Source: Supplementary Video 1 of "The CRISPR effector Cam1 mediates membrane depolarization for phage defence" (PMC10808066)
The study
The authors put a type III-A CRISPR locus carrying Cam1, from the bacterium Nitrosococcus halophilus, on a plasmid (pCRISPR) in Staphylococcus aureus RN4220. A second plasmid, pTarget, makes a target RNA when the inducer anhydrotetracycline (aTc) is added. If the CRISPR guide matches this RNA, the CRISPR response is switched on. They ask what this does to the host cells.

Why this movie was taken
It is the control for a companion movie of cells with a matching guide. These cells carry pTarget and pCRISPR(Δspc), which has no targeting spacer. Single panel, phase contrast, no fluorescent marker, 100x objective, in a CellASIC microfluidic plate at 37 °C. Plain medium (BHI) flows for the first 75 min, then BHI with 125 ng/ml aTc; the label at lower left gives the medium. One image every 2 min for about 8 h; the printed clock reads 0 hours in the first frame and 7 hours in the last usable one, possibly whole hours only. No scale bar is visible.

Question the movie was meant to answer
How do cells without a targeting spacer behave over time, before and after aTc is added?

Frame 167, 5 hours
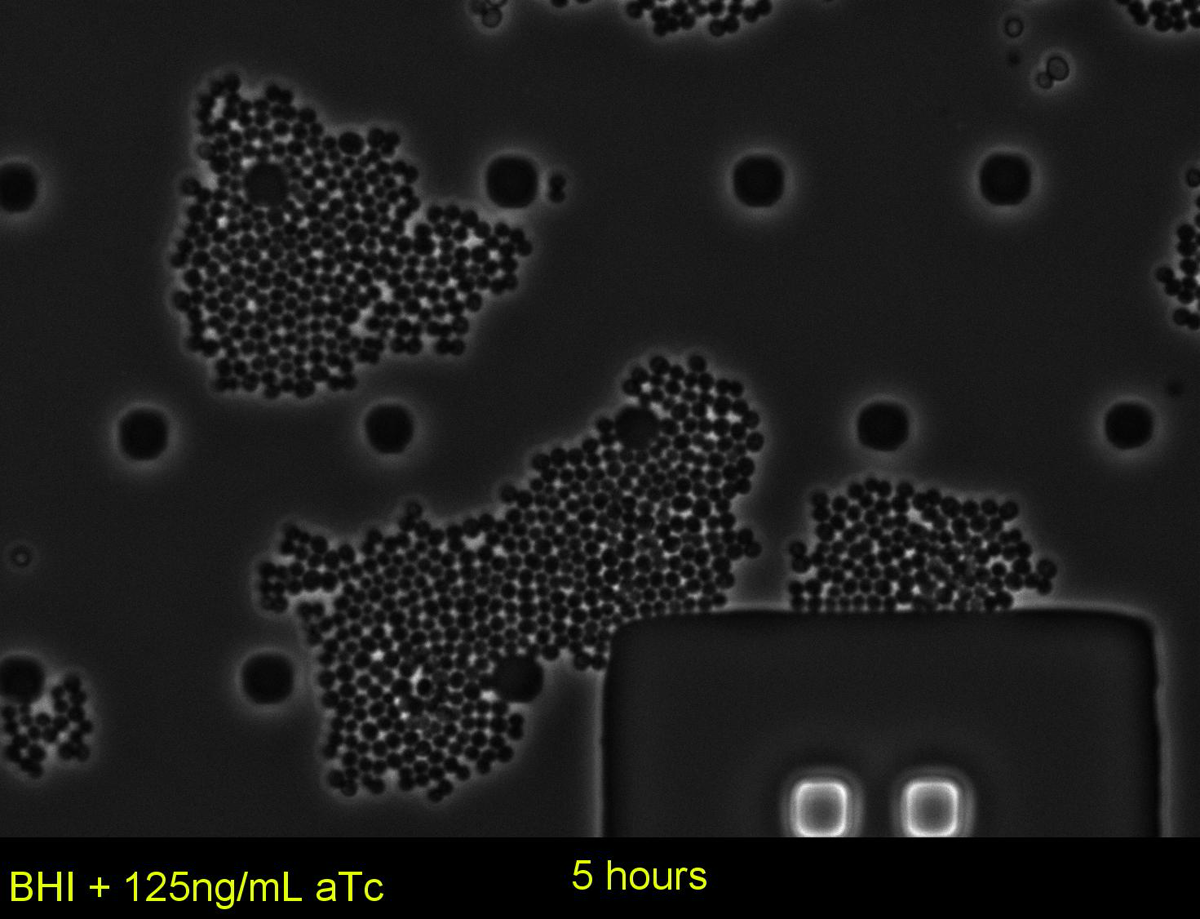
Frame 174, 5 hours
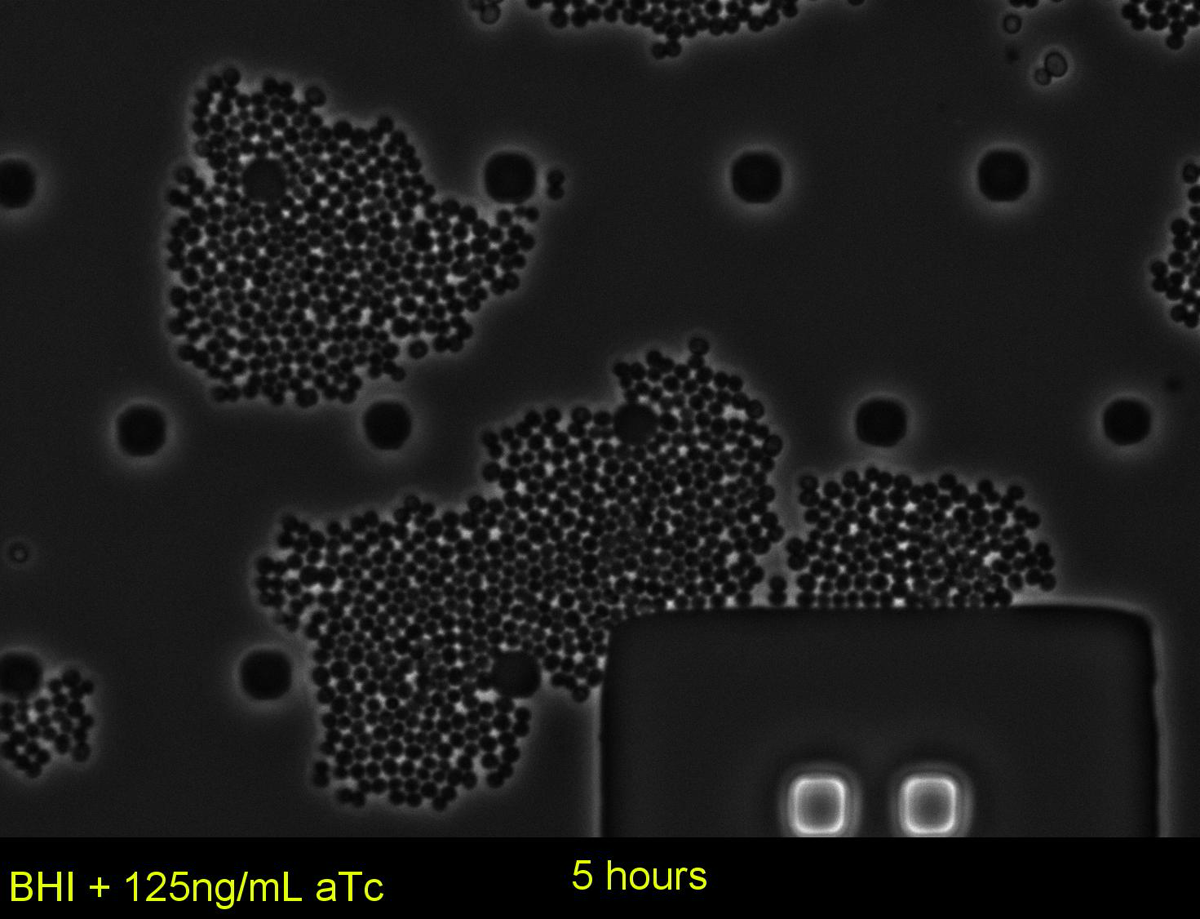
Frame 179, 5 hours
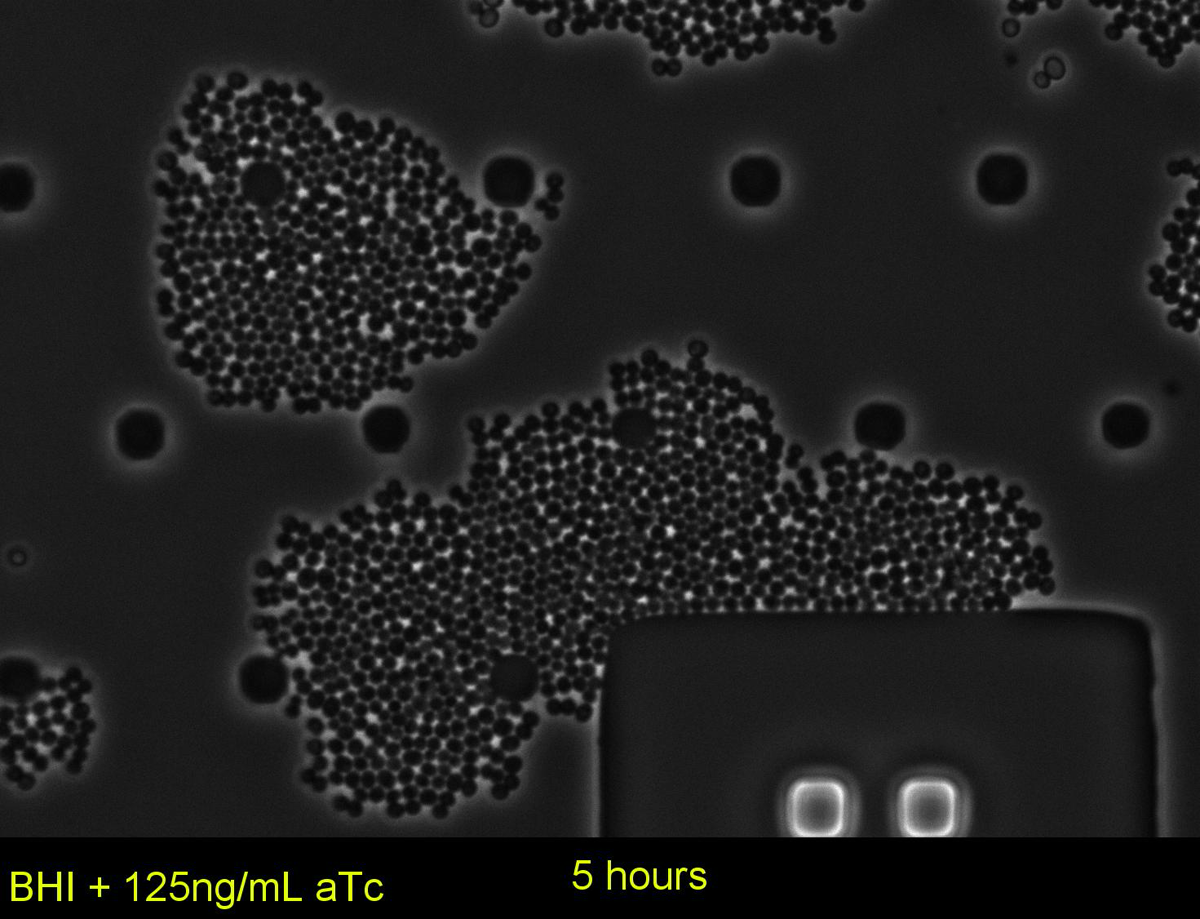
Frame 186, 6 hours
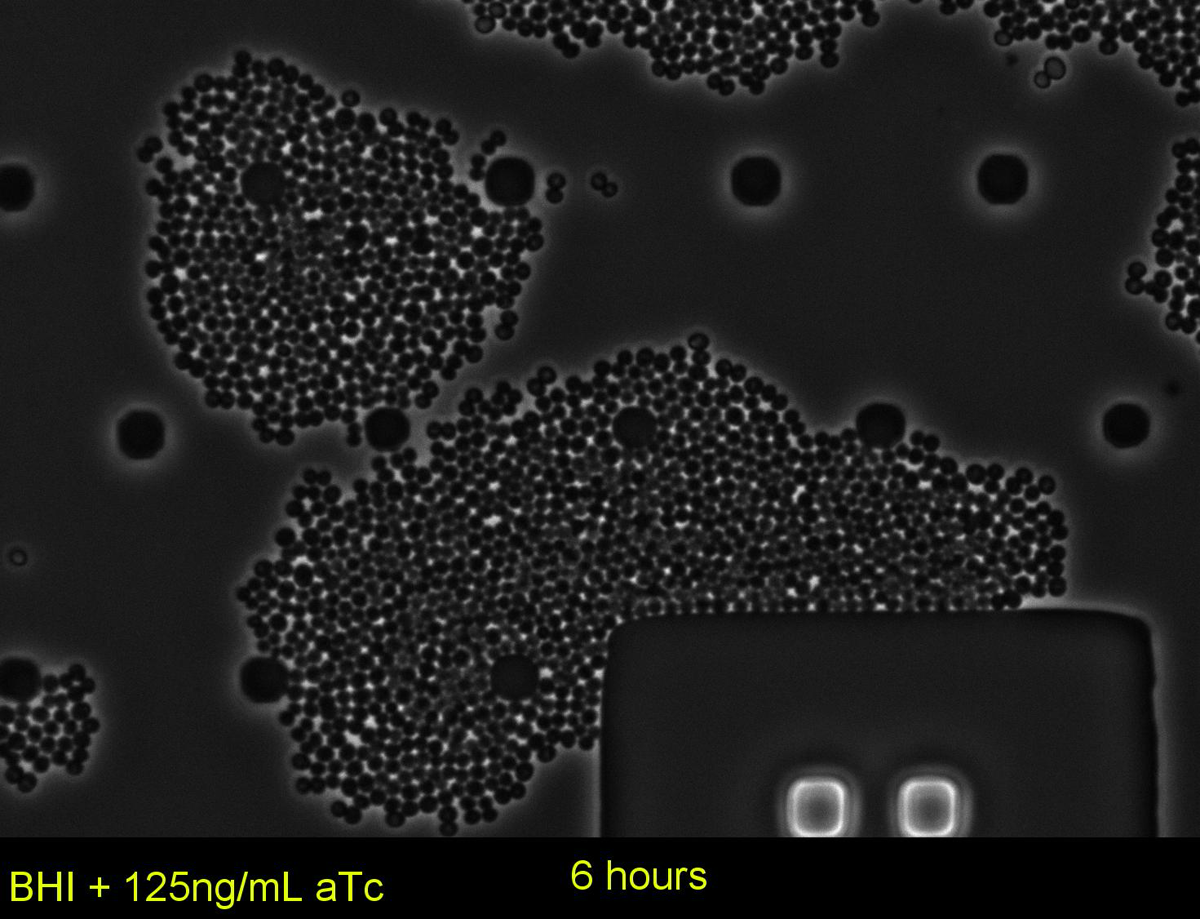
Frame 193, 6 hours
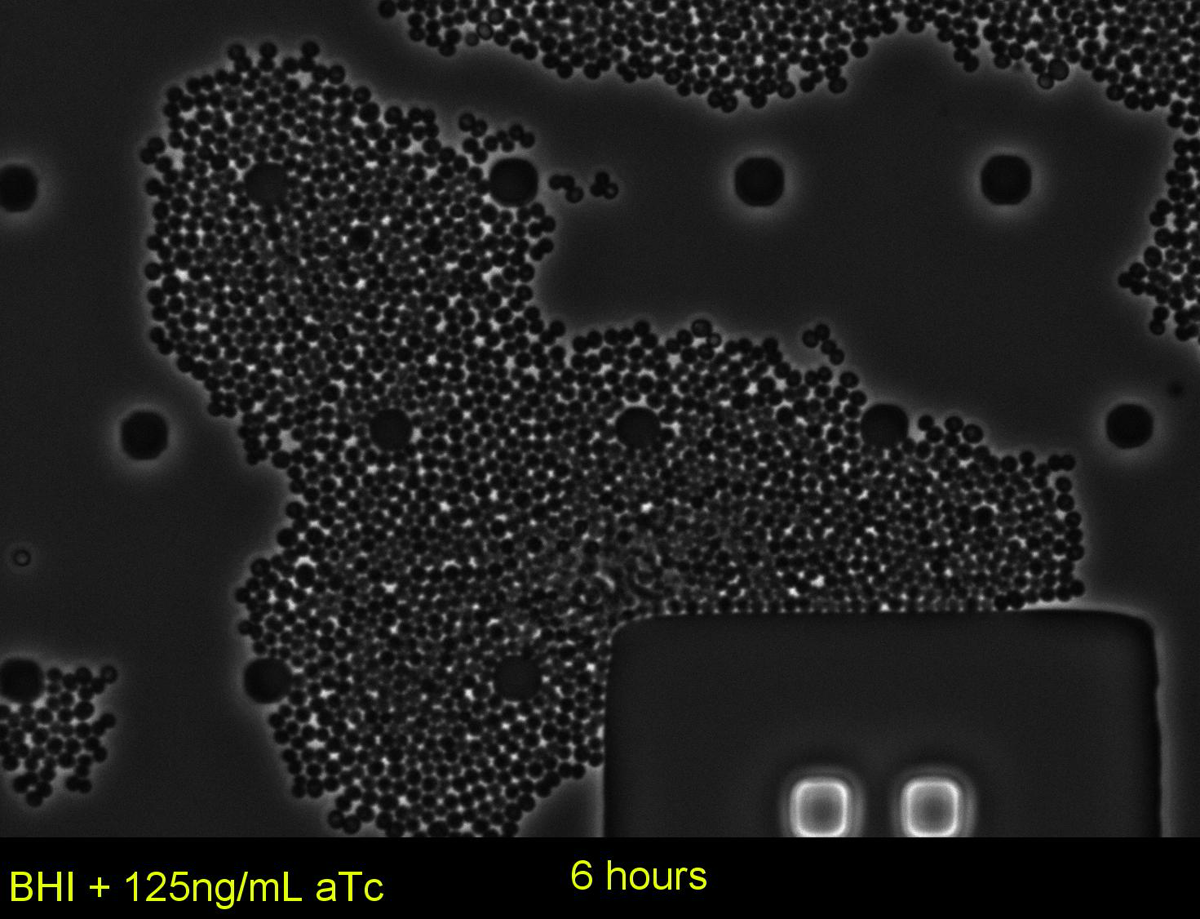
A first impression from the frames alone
Growth of the sheet appears to force the chamber open: blur first, then corner retreat, then cells over a post. Seen: the changes come in order and spread outward from one place. Interior cells turn grey (about frames 167-186), a blurred patch with bright crescents appears by the corner (about 193), dark cells notch the block's corner (about 205), a string of cells lines the cut-off corner (213-234), and cells seem to lie over part of a nearby post by the end. Posts nearest the blur lose definition most, while posts in the open channel stay dark. Known: confined growing microbes can deform elastic chambers. Inference: division builds enough pressure to lift or peel the ceiling or wall, giving a crude in situ pressure gauge for cocci with no active Cam1 response. It also means late phase contrast here cannot be read simply as cell health.

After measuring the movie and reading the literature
Crowded bacteria pry open their growth chamber
As a sheet of dividing Staphylococcus aureus fills a thin chamber, the cells blur in its most crowded part and then move into space that one wall corner and a few small posts had occupied, probably because growth pushes the chamber open, although no height or pressure was measured.

What cannot be tested comes first: there is no chamber height, pressure or cell-free control, so the cause is inferred.

In this control movie the bacteria grow into a near-continuous sheet, and the chamber seems to give way beside one corner of the support block. Between frames 186 and 193 the sheet there loses its crisp dark cells, and the loss spreads outward: dark cell-body pixels fall from 23% to 9% within 60 px of the corner, but only from 27% to 23% at 320-420 px. About half an hour later cells enter the corner's outline and end as a chain along an edge some 24 px, roughly 1.5 um, further in. The far corner and top wall hardly change, though dense sheet never buried that far corner. Features inside the block stay sharp, so this is not a loss of focus.

Only 1 of 13 posts is clearly invaded, the one nearest the corner; about a fifth of its footprint changes. Two others beside the blur brighten but keep their outline. Brightening itself is a poor sign of lifting: a remote post greyed on being surrounded, while surrounded posts in Video 4 stayed dark under a different display scaling. The reader's early 'grey' stage is not a steady trend.

Post invasion repeats in 1 of 5 other movies. In Video 8, where survivors of a different strain form a large blurred sheet, 3 of 17 detected posts plus one at the image edge are overrun, all inside the blur. In Video 4, with moderate sheets, 0 of 27 are. Colonies in Videos 2, 5 and 6 are too small to test it. The effect therefore follows crowding, not the lack of an active Cam1 response. Corner retreat was seen once, and no other movie buries a corner deeply enough to test it.

The best explanation is that growth force makes a soft chamber yield and lose its seal beside the densest cells. Seen: cells inside once-solid outlines, after blur. Untested: pressure, roof lift and a second layer. Sideways squeezing remains possible, and a weak bond may decide which parts yield.

The paper uses the movie only to show growth; Fig. 1d does not show the corner, nor do the other microscopy figures mention it. E. coli widening PDMS channels and yeast inflating PDMS chambers are already known. What is left is a new setting and a practical warning: late blur and greyness here should not be read as poor cell health.

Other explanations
1) Optics only: cells of similar refractive index remove the dark contrast of posts and walls. Likely for early greying here (post 265,191), but surrounded posts in Video 4 stay dark (core 3 or below; display scaling there is clipped and differs), so greying is unsettled either way. It cannot put cells inside outlines. As full explanation 0.05.
2) Focus drift: squares and sheet edges stay sharp, blur is local. 0.02.
3) Sideways elastic squeeze of corner and posts without lift: fits the rounded corner; fits less well with Video 8 posts eaten from their rims until gone. 0.25.
4) Weak bond or flow pressure as sole cause: flow stated constant at 13.8 kPa, and invasion only in dense sheets. 0.1 alone; a weak bond may well choose which corner and posts yield, since neighbours did not.
5) Stacking in a fixed taller chamber: could explain the blur, not invasion.
Rivals 3-5 overlap with the main reading.

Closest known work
Nearest: PMC5938360 (opened by keyword): growing E. coli in long PDMS channels build pressure, widen the channel in phase contrast, form multiple rows, and sometimes release; about 0.2 MPa quoted for a few hundred nm. Same: bacterial growth deforms elastomer and adds rows. Differs: E. coli, dead-end channels.
PMC11809470 (opened by keyword): confined yeast deform an elastic PDMS chamber, calibrated at 8.2 um per MPa; height rises with growth pressure. Already a growth-pressure gauge. Differs: yeast, designed chamber.
PMC13170230 (opened by keyword): S. aureus in rigid tapered silica channels; division blocked below 600 nm. No chamber deformation.
PMC6180060, PMC8963879: search openings only, crowded E. coli colonies.
Left as new: cocci in an open-sided sheet entering footprints of posts and a block corner; I did not find this in 10 searches of open papers.

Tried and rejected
Banner-biased registration replaced by post matching. Ray-based wall edges fooled by the wall fringe vanishing. Post greying as a height gauge rejected: a remote post greys when surrounded while surrounded Video 4 posts stay dark. Outward post motion not resolvable. Fixed-point post readings in Video 8 at (58,271) and (164,175) missed the posts and were replaced by detected centres. Pressure not estimated.

